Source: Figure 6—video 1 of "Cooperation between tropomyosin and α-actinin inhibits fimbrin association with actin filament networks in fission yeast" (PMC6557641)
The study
The authors ask how actin-binding proteins sort to different actin networks in fission yeast (Schizosaccharomyces pombe), using live cells and purified proteins. Two of these proteins are found at the contractile ring: α-actinin Ain1, an actin filament crosslinker, and tropomyosin Cdc8, which binds along the sides of filaments.

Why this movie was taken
It tests the two proteins alone and together on actin assembling in vitro; there are no cells. Purified chicken skeletal muscle actin (1.5 µM, 15% Alexa 488-labelled, green) is filmed by TIRF microscopy in a flow chamber. Ain1 and Cdc8 are unlabelled, so only actin is visible. Four panels, left to right: 400 nM Ain1; 400 nM Ain1 + 125 nM Cdc8; 400 nM Ain1 + 500 nM Cdc8; 500 nM Cdc8. The printed clock runs from 0 to 510 s; the methods give 5 s between images unless otherwise noted. Scale bar 5 µm.

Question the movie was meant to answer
How are actin filaments organised over time with Ain1 alone, Cdc8 alone, or both, and does the Cdc8 concentration matter?

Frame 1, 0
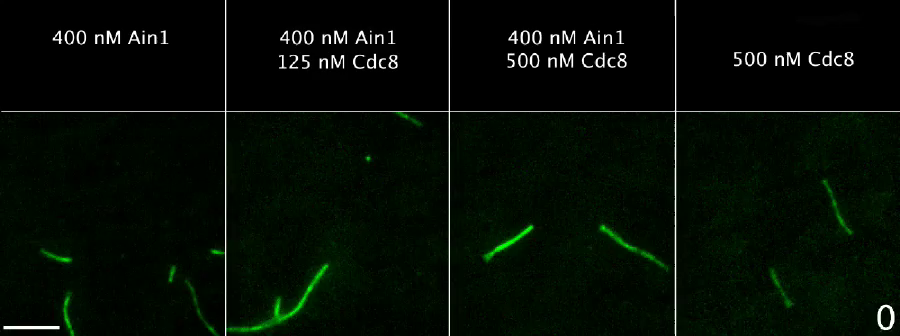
Purified actin is polymerising here without any cellular machinery. Monomers nucleate spontaneously, then add mainly at the fast-growing barbed ends, so filaments should lengthen until they meet. From other work, α-actinins such as Ain1 have two actin-binding ends and can bridge neighbouring filaments into bundles, probably exchanging quickly enough for the bundles to rearrange. Tropomyosin Cdc8 is a coiled-coil that joins end to end along a filament, binding so cooperatively that on similar actin, labelled Cdc8 was not seen to bind below 1 µM but coated nearly all of it at 2 µM (PMC5404920). At 125 or 500 nM, Cdc8 alone may therefore coat filaments only sparsely. The test is whether Cdc8 blocks, tolerates or helps Ain1's crosslinking. Since only actin is labelled, binding of either protein must be inferred from filament arrangement, with brighter, thicker lines suggesting several filaments side by side.

All four mixtures are at an early, sparse stage, with a few mostly separate filaments roughly 1–6 µm long and one longer one with Ain1 plus low Cdc8. At about 1.5 µM actin, several micrometres takes a minute or two to grow, so assembly probably began before clock 0. In that low-Cdc8 mixture a short filament already touches the long one, by crossing or crosslinking. Some filaments with both proteins look brighter, but without a single-filament reference, bundling cannot yet be claimed.

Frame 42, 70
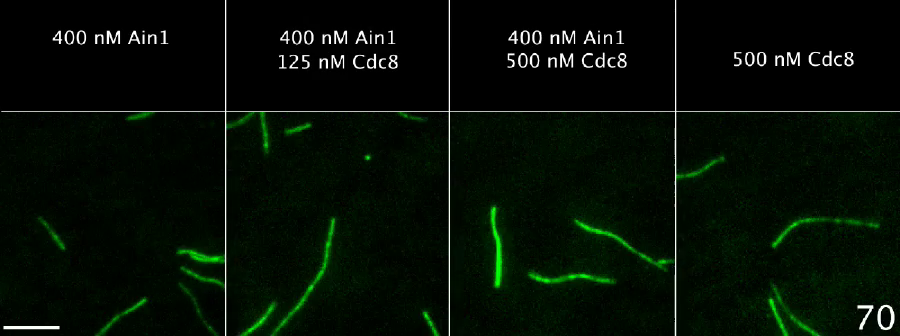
Growth still dominates, with crosslinking only just becoming possible. The filaments lengthen steadily: with both proteins at high Cdc8, one goes from about 5 to 7 µm, and with Cdc8 alone one roughly doubles from 5 to 10 µm. One filament per mixture cannot establish a rate difference, but neither Ain1 nor Cdc8 prevents elongation. A filament already almost 6 µm long that turns up within 10 s at high Cdc8 must have arrived from solution, not nucleated there.

Filaments pivot and bend freely, probably held at few points, and this swinging brings neighbours into contact. With low Cdc8, the contact noted at clock 0 came apart by 5 s; the same short filament meets the long one repeatedly from 30 to 55, even swinging across it, and lies apart again by 65, so none of these touches was a lasting crosslink. With Ain1 alone, two neighbours that had been crossing close by 60 and still lie partly alongside each other in a brighter stretch, possibly a first Ain1-bridged pair. At high Cdc8, the three main filaments stay separate; one carries more signal along its lower part, so it could already be two filaments there or simply lie nearer the surface.

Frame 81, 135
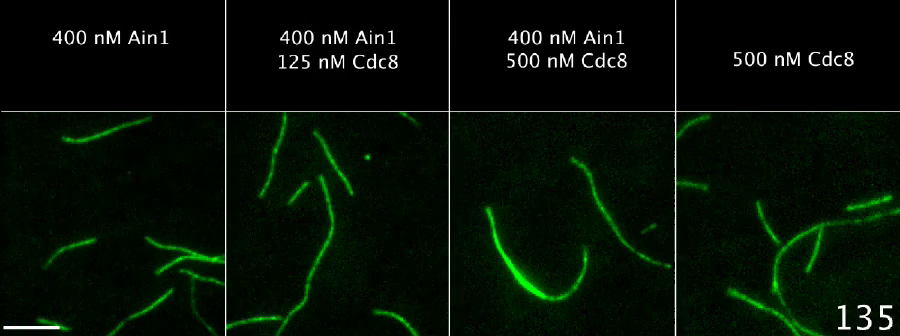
Filaments in the high-Cdc8 mixture with Ain1 have joined side by side, the first contact to last. Their ends touch at clock 80, part by 90 and meet again at a sharp kink by 100. By 105 the kink has become a smooth curve with a thick, bright stretch of about 5 µm, which persists to 135. Ain1 probably needs several bridges to hold the filaments, and each one keeps them close enough for the next to form. End-to-end annealing alone would not thicken the line. The thick stretch carries roughly 2.5 times the actin signal of the thin tail, and one partner was already brighter at 70, so what I call the pair may contain a third filament.

With Ain1 alone, the suspected pair repeatedly closes and splays, so it was not firmly bundled along its length. With low Cdc8, contacts at 110 and 125 have come apart by 135. With Cdc8 alone, filaments meet and cross without a comparable thick stretch. Cdc8 at 500 nM therefore does not exclude Ain1 crosslinking and may favour it, but this is one event.

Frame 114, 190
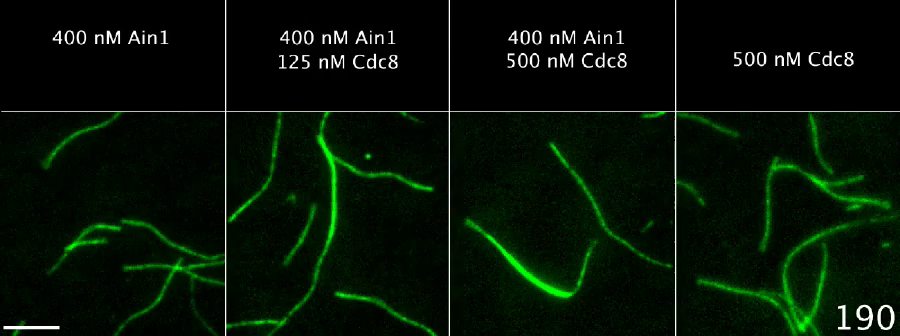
Lasting side-by-side contact now appears in the low-Cdc8 mixture with Ain1 too, but it is less secure. A filament end swings onto the long filament by 150 and lies along it from 155 to 170 in a bright stretch. From 175 to 185 the strands stand open as a loop, and by 190 they have closed again over several micrometres, while one arm still splays off. This looks like Ain1 bridges letting go and re-forming, probably with too few engaged at once to hold the whole overlap.

At high Cdc8, the earlier pair never separates, and its thick part creeps further toward the bend. That part stays smooth and fairly straight while the thinner tail swings to a sharp angle, as expected if crosslinked filaments resist bending more than a single one.

With Ain1 alone, lengthening filaments meet and cross, but overlaps stay short or splay. With Cdc8 alone, two ends meet by 180 and others overlap briefly by 190, so contact alone is not evidence of crosslinking. Persistence so far suggests Cdc8 helps Ain1 bundling, from one pair per mixture.

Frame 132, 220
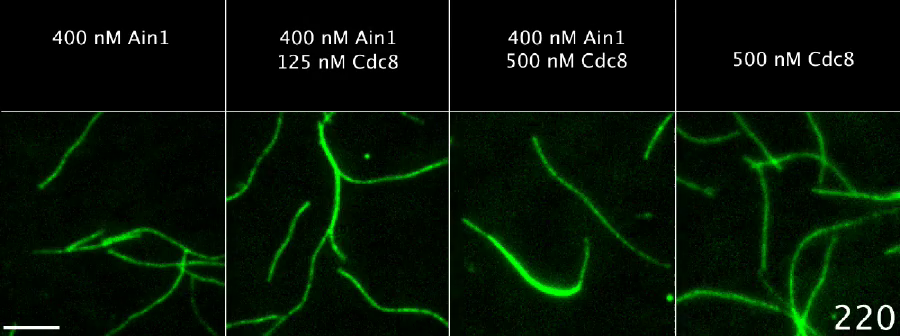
Ain1 bridges in the low-Cdc8 mixture are failing and re-forming, and the pair comes out of it zipped more extensively. By 195 the shorter partner has peeled off the long filament, and at 200 to 205 it only crosses it at a shallow angle. By 210 the two are joined again from their upper end, and the closed stretch then lengthens downward until only a short tip splays at 220. This progressive closure fits each bridge holding the strands close enough for the next one to form, as guessed earlier. The arm that splayed at 190 now leaves the bundle lower down, so it has probably been drawn in too.

With high Cdc8, the pair never opens; its bend sharpens and relaxes while the thick stretch gains about 2 µm.

With Ain1 alone, neighbours align at 195 to 200, splay by 205, and overlap again at 220, though a short junction at the base of the left-hand pair stays closed throughout. With Cdc8 alone, filaments cross, slide alongside and part within seconds. The contrast still suggests that Cdc8 stabilises Ain1-linked contacts, more so at higher concentration, but from very few pairs.

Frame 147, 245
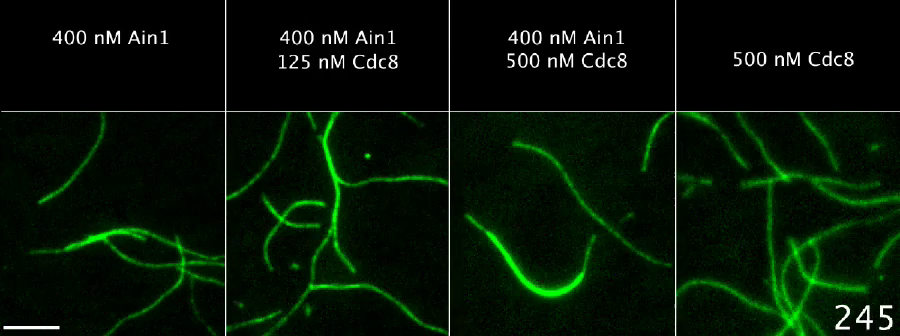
With Cdc8 at either concentration, the Ain1-linked pairs hold, and they loosen only where bridging ends. At high Cdc8, the pair stays closed and its bright part reaches further round the curve and further up the opposite arm, leaving shorter thin ends. The overlap gains about 2 µm while the whole structure barely lengthens; sliding would have shortened it, so the partners are probably growing along each other, with Ain1 adding bridges behind their tips. At about 0.04 µm/s, the advance round the curve is as fast as actin should elongate here. With low Cdc8, the main stem stays zipped; its lower tip lies close alongside at 225, forks off by 230 and stays splayed to 245. The end of another filament comes down beside the top of the stem by 240 and touches it by 245, and a neighbouring filament touches the lower arm at 230, leaves, and returns by 245.

With Ain1 alone, the splayed strands close by 230 into a bright stretch of several micrometres. An end peels off at 235, but the stretch closes again through 245. Ain1 can therefore probably bundle without Cdc8, so the contrast I drew at 220 is weaker. With Cdc8 alone, denser filaments cross and slide, brightening mainly at intersections, without forming a comparable lasting thick stretch.

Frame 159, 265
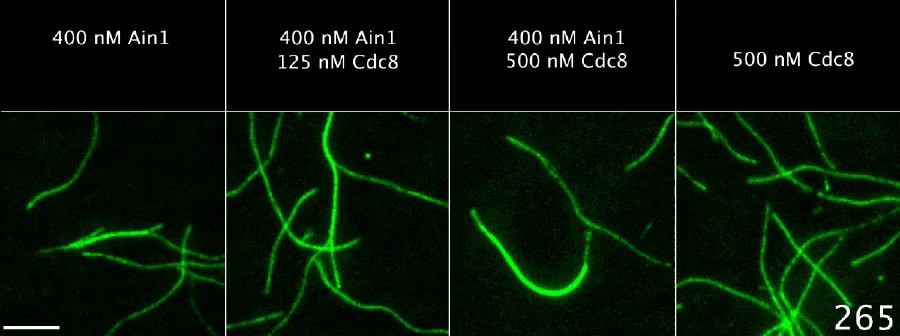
Ain1 bridging in the low-Cdc8 mixture opens from within and repairs itself. The stem's fork climbs at 250, and by 255 two strands run visibly apart between contacts that hold above and below. By 260 they have zipped again, and at 265 the closed stretch reaches further down. Surviving bridges probably keep the strands close enough for new ones to form. A neighbouring filament now crosses the stem at a steep angle from 255 to 265 without aligning, so this could be overlap, not crosslinking.

With Ain1 alone, the strands separate, then close into a compact bright stretch at 260 before their ends fray at 265. One strand leaves the group and lies free below it, so membership is still unstable.

With high Cdc8, the pair never opens, and its brighter part now extends nearer its upper-left end. Its other tip comes close to a single filament, possibly touching it. Filaments with Cdc8 alone pivot and cross without lasting pairing. Ain1 bundling remains steadiest with high Cdc8.

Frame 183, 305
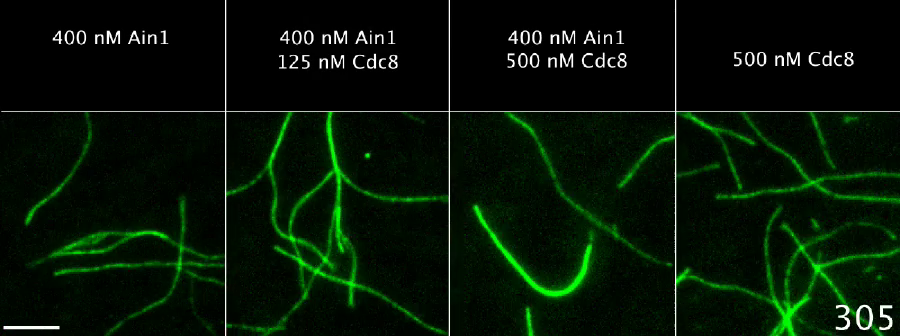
Ain1 at low Cdc8 is now linking more filaments into a branched network while losing hold of the old stem's lower half. From 270 to 290 that half opens into separate strands, though the part above stays zipped. Meanwhile two filaments to its left, which merely crossed at 265, swing parallel by 285, merge by 290 and remain joined above a fork at 305. A nearby free filament lands its upper end on the stem at 295 and is still there at 305. The filament that crossed the stem steeply has swung off, supporting simple overlap.

With Ain1 alone, the strands close into a bright stretch at 275 to 290, then open by 295 into a loop still joined at both ends, so bridging remains reversible.

At high Cdc8, the pair never opens and its thick part reaches closer to the thin tip, which nears a single filament without aligning. A bright filament entering from below by 305 could be another bundle. Cdc8 alone still gives crossings without lasting pairs.

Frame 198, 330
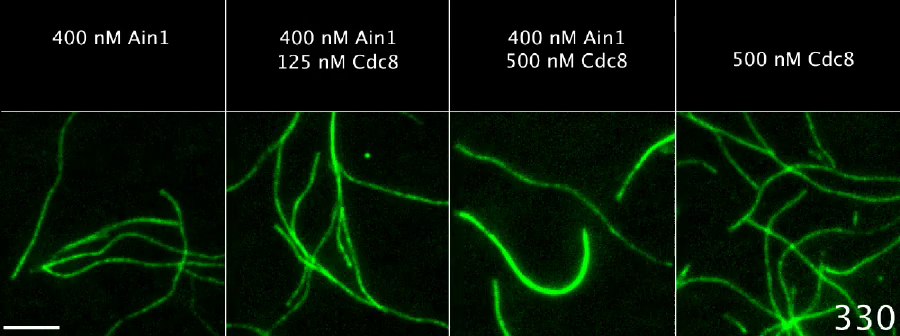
At high Cdc8, Ain1 appears to have joined a second pair of filaments. Two lie nearly parallel near the upper right at 325, and by 330 one brighter, thicker line replaces them, so the smooth zipping is no longer seen in just one pair, though this one has still to prove lasting. The original pair never opens, and its thin tail is now almost gone, as expected if the shorter partner grew along its neighbour. Its tip swings away from the single filament without pairing.

At low Cdc8, Ain1 links keep turning over. The filament end that landed on the stem at 295 is free by 315, so that contact did not last. The stem partly recloses above a fork, while lower strands align into a bright stretch by 330, which one stem arm reaches.

With Ain1 alone, strands fan apart, partly regroup at 320 and open again, gathered mainly at their left ends. With Cdc8 alone, filaments swing into new contacts, but still mostly cross without thickening.

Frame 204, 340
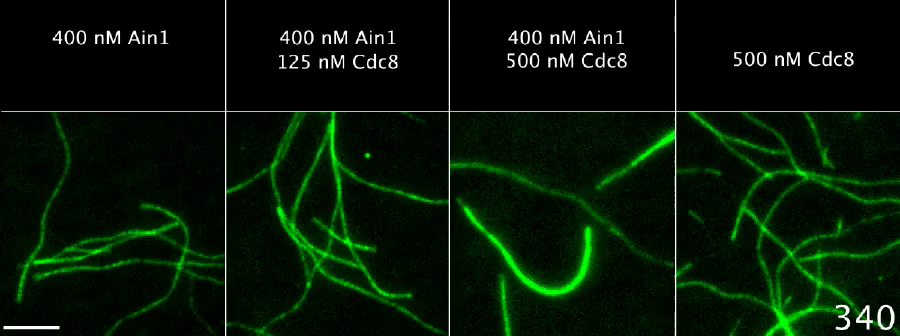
Ain1 bridges in the low-Cdc8 mixture are letting go again and contacts are being swapped between strands. The bright lower stretch formed by 330 has opened into two strands by 335, and by 340 they lie close together only at their upper-left part. The short filament that lay along a stem arm swings to cross it steeply. Meanwhile, the strand whose upper end was free touches the stem near its top from 335 to 340, and the lower tip of the right-hand stem arm, which reached the lower strands, swings loose. Each link probably has too few bridges to resist thermal bending.

At high Cdc8, the second pair passes its first test: its thick part holds through 340 and straightens, with a thinner end projecting. The original pair stays closed, so stable bundling now rests on two examples.

With Ain1 alone, the fanned strands draw together at 335, but by 340 their left ends have begun to part, so that anchor was reversible too. With Cdc8 alone, filaments pivot and cross, brightest where many converge, without a lasting thick stretch.

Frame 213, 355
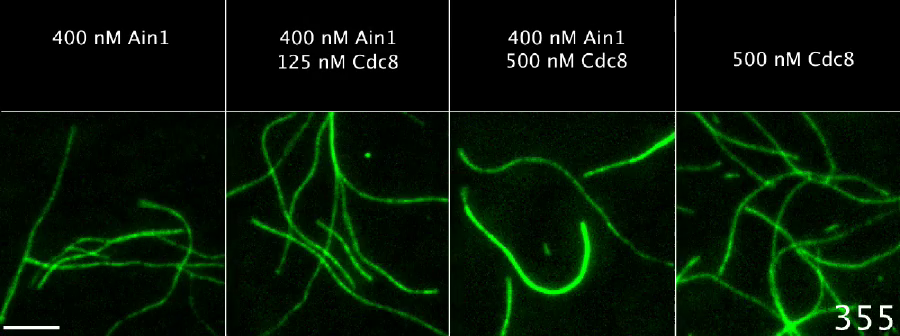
Ain1 without enough Cdc8 keeps rearranging its filaments instead of locking them. In the low-Cdc8 mixture, the strand that touched the stem near its top has come away along the visible stem by 345, running about 1 µm from it, but by 355 it closes on the stem again at the upper edge of the field, so this contact keeps reopening and returning. Several lower strands converge at 345, spread by 350, then run partly alongside again at 355, while the upper stem stays closed above its fork. With Ain1 alone, the left ends regroup at 345, then splay into open loops by 355, leaving a brighter upper stretch.

At high Cdc8, both pairs hold. The second pair's thin end kinks sharply at 345, swings down, then straightens by 355 while the thick part stays straighter, consistent with added stiffness where filaments are crosslinked.

With Cdc8 alone, two lower filaments draw alongside at 345 and appear to overlap for about 4 µm by 355. Crowding probably suffices for this without a crosslinker, so persistence, not proximity, must separate them from Ain1 bundles.

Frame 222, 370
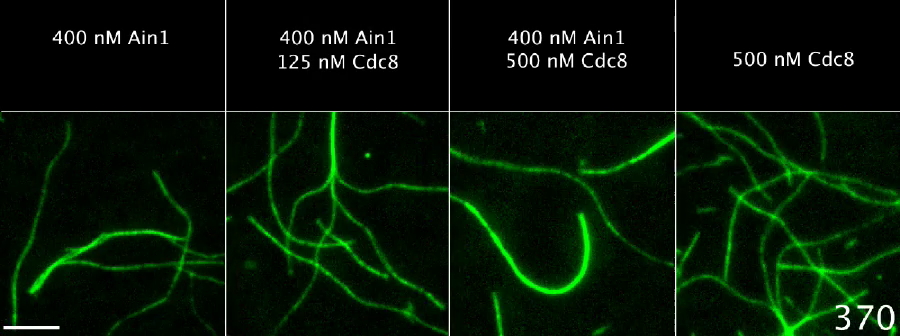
Ain1 at low Cdc8 gains one extended contact while losing others. A strand that met the stem only near its top at 365 lies against it down to the fork by 370, adding roughly 3–4 µm of closed, bright stem. Such rapid zipping probably reflects bridges forming progressively from the existing junction. Below, the two nearly parallel strands close at 360, part by 365, and one tip swings away by 370. The short filament also lies along a stem arm at 360–365, then peels back until only its lower end is near it.

With Ain1 alone, the open loops narrow at 365 and close by 370 into a bright, compact bundle of several micrometres, with one strand still separate below. This again shows that Ain1 can probably bundle without Cdc8, though persistence is untested.

At high Cdc8, both pairs stay closed while the second pair's thin end kinks and swings, now reaching the neighbouring single filament. With Cdc8 alone, the bright convergence of many filaments loosens by 370, as expected for overlap without a crosslinker.

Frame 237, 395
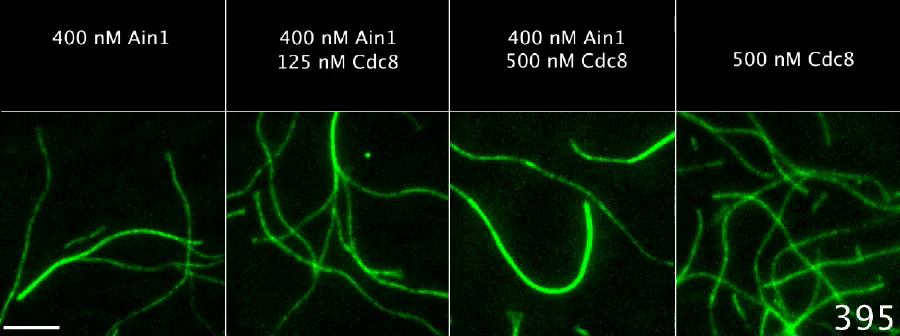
Ain1 alone now keeps part of its bundle together for longer. The compact stretch closed at 370 stays mostly aligned through its middle until 395, while its left tip frays at 380–390 and then closes to a point. The bridges there probably release first at the ends, where strands have fewer neighbouring links and swing most. This strengthens the case for bundling without Cdc8, though it remains looser than at high Cdc8.

At low Cdc8, the upper stem stays zipped, but its fork opens by 375, closes downward through 385 and reopens. The short filament lies along the lower part of a stem arm at 375, separates at 380, crosses it at 385, and aligns partly again by 390–395 with its tip splayed.

At high Cdc8, both pairs stay closed. Their ends touch or nearly touch the single filament at 375–385. The second pair's end then swings well away, while the curved pair's tip is left just short of the filament at 390–395, so brief contact at an angle does not suffice for bundling even here. With Cdc8 alone, filaments keep curving and crossing; they are brightest where many converge at the lower edge, without a lasting thick stretch.

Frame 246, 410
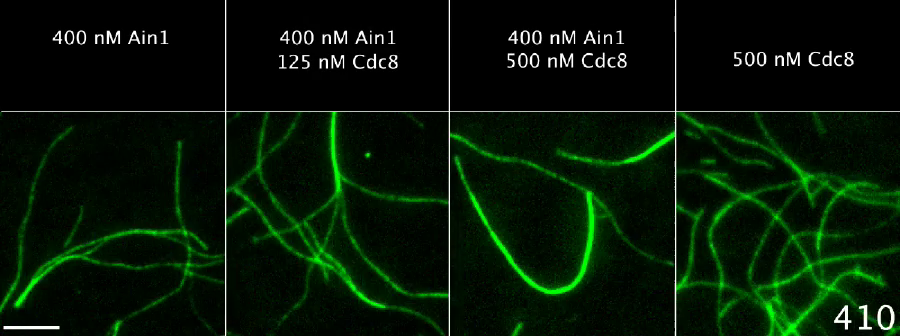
Ain1 bundling without Cdc8 loosens again. The strands that stayed mostly aligned until 395 open from the left by 400, show separate tips at 405, and by 410 rejoin at that end but leave gaps along their length. The bundle noted at 395 was therefore longer-lived but still reversible, as expected if few bridges hold at any moment.

At low Cdc8, Ain1 appears to swap partners. The upper stem stays zipped while, below the fork, strands from the left draw alongside others at 400–405 and converge into a brighter stretch by 410. One stem arm now runs separately to their right.

At high Cdc8, both pairs stay closed. The curved pair's tip meets the single filament at 405–410, where that filament now seems to bend. This could be a first Ain1 attachment, but it must outlast the earlier brief touches.

With Cdc8 alone, two filaments run together for about 2–3 µm before diverging, so crowding can mimic a short zipped junction.

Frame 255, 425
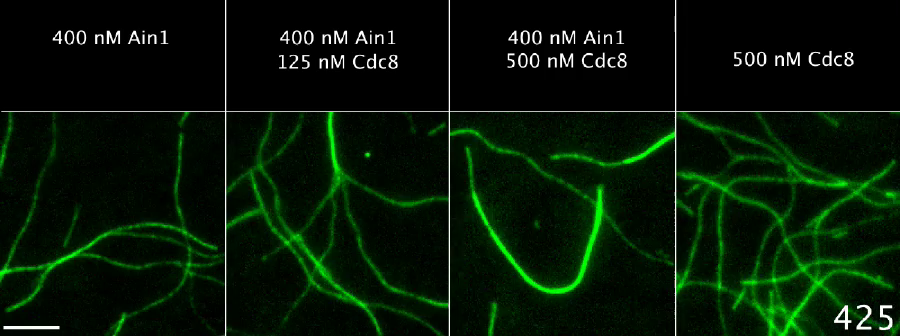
Ain1 bridging without Cdc8 fails again. The strands that rejoined at their left end by 410 are open there by 415, converge toward that end at 420, and by 425 cross at a shallow angle with both left tips apart, leaving only a short overlap. The bundle seen from 370 to 395 was therefore a temporary state.

At low Cdc8, Ain1 links still turn over. The left-hand strands merge into a thick stretch at 420, then run as separate, nearly parallel lines by 425, joined mainly lower down. The upper stem stays zipped, although its fork moves down at 415 and back up by 425.

At high Cdc8, both pairs stay closed. The curved pair's tip now projects about 2 µm past the single filament, which has straightened, so the two cross without aligning. They have nevertheless met in every frame since 405, longer than the earlier touches, so the attachment I suggested at 410 is possible but unproven. A steep meeting probably offers Ain1 too little overlap to build on.

With Cdc8 alone, a bright overlap at 415 is gone by 420 while another appears by 425, as expected for chance contact.

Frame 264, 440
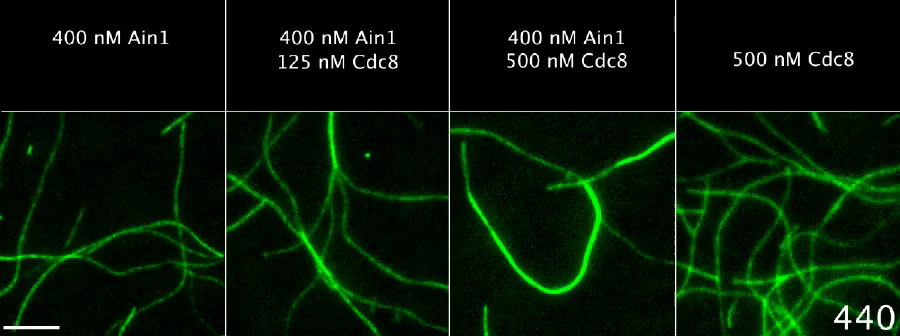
Ain1 has probably begun to link the structures at high Cdc8. Through 435 the curved pair's arm and the single filament only cross, but the crossing keeps its place while the filament swings around it. By 440 the arm beyond the crossing has turned to lie along the filament: over about 3 µm the two show as one line, and the filament leaves it at a new bend. A crossing that stays put and then closes from there fits a first Ain1 link from which more bridges form. The second pair's thin end kinks upward at 430, swings down across the single filament by 435 and crosses at the same place at 440, which could still be simple overlap. Both pairs stay closed.

At low Cdc8, the left-hand strands that ran apart at 425 converge at 430–435 into a compact bright stretch, still closed over roughly 5 µm at 440. The upper stem stays zipped, while one arm remains separate below its fork.

With Ain1 alone, the strands mostly cross and enclose open loops, regaining only short contacts, so bridging stays sparse. With Cdc8 alone, upper filaments converge into a shallow-angle overlap by 440, while bright intersections elsewhere shift as filaments bend.

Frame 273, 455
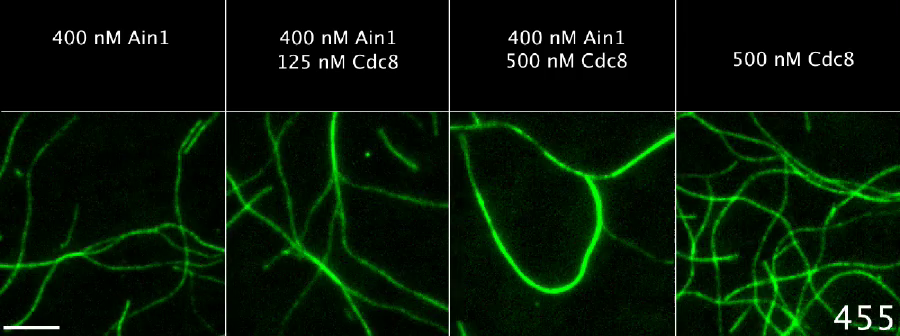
Ain1 now appears to be joining the structures at high Cdc8 into one network. The second pair's thin end, which crossed the single filament at 440, swings up and lies along it by 445. The alignment holds through bending at 450, and by 455 a brighter stretch of roughly 4–5 µm continues leftward from the junction. The curved pair's arm stays aligned with the same filament, which still leaves it at the bend, so three structures now share long shallow overlaps, favouring crosslinking over chance. Cdc8 at this concentration probably lets enough Ain1 bridges engage to hold such contacts once aligned, although whether it coats these filaments is not visible.

With Ain1 alone, a short filament aligns brightly with its neighbour at 450, then separates into two visible parallel strands at 455. At low Cdc8, the left-hand strands fan out above a shorter bright junction, while the upper stem stays zipped. With Cdc8 alone, the overlap formed by 440 shows separate, nearly parallel strands at 455, but the image also sharpens then, so they may not have been fully together before.

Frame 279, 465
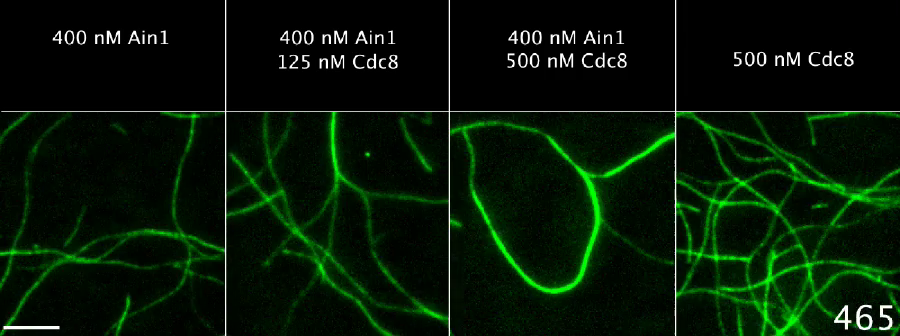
Ain1 at low Cdc8 swaps one filament's partner while a neighbouring junction falls apart. The right-hand arm runs down with a stem strand at 455, separates by 460, and by 465 lies against the branch to its right for roughly 3 µm below the fork. Bridges probably released on one side while new ones formed on the other, from the still-zipped stem. Below, the bright junction opens into several strands by 460, leaving two mostly separate lines by 465.

At high Cdc8, the three-way junction outlasts this bending, and the bright stretch leading left from it stays closed, supporting the attachment inferred at 455. The curved pair's thin far end also meets the upper filament at 460–465, closing a loop, but this steep contact may be only overlap.

With Ain1 alone, the short parallel pair closes at 460, but by 465 the short filament has swung off to cross its neighbour steeply, so that bridge did not last, and the lower strands open into loops. With Cdc8 alone, upper strands close into a bright overlap at 460 and loosen by 465.

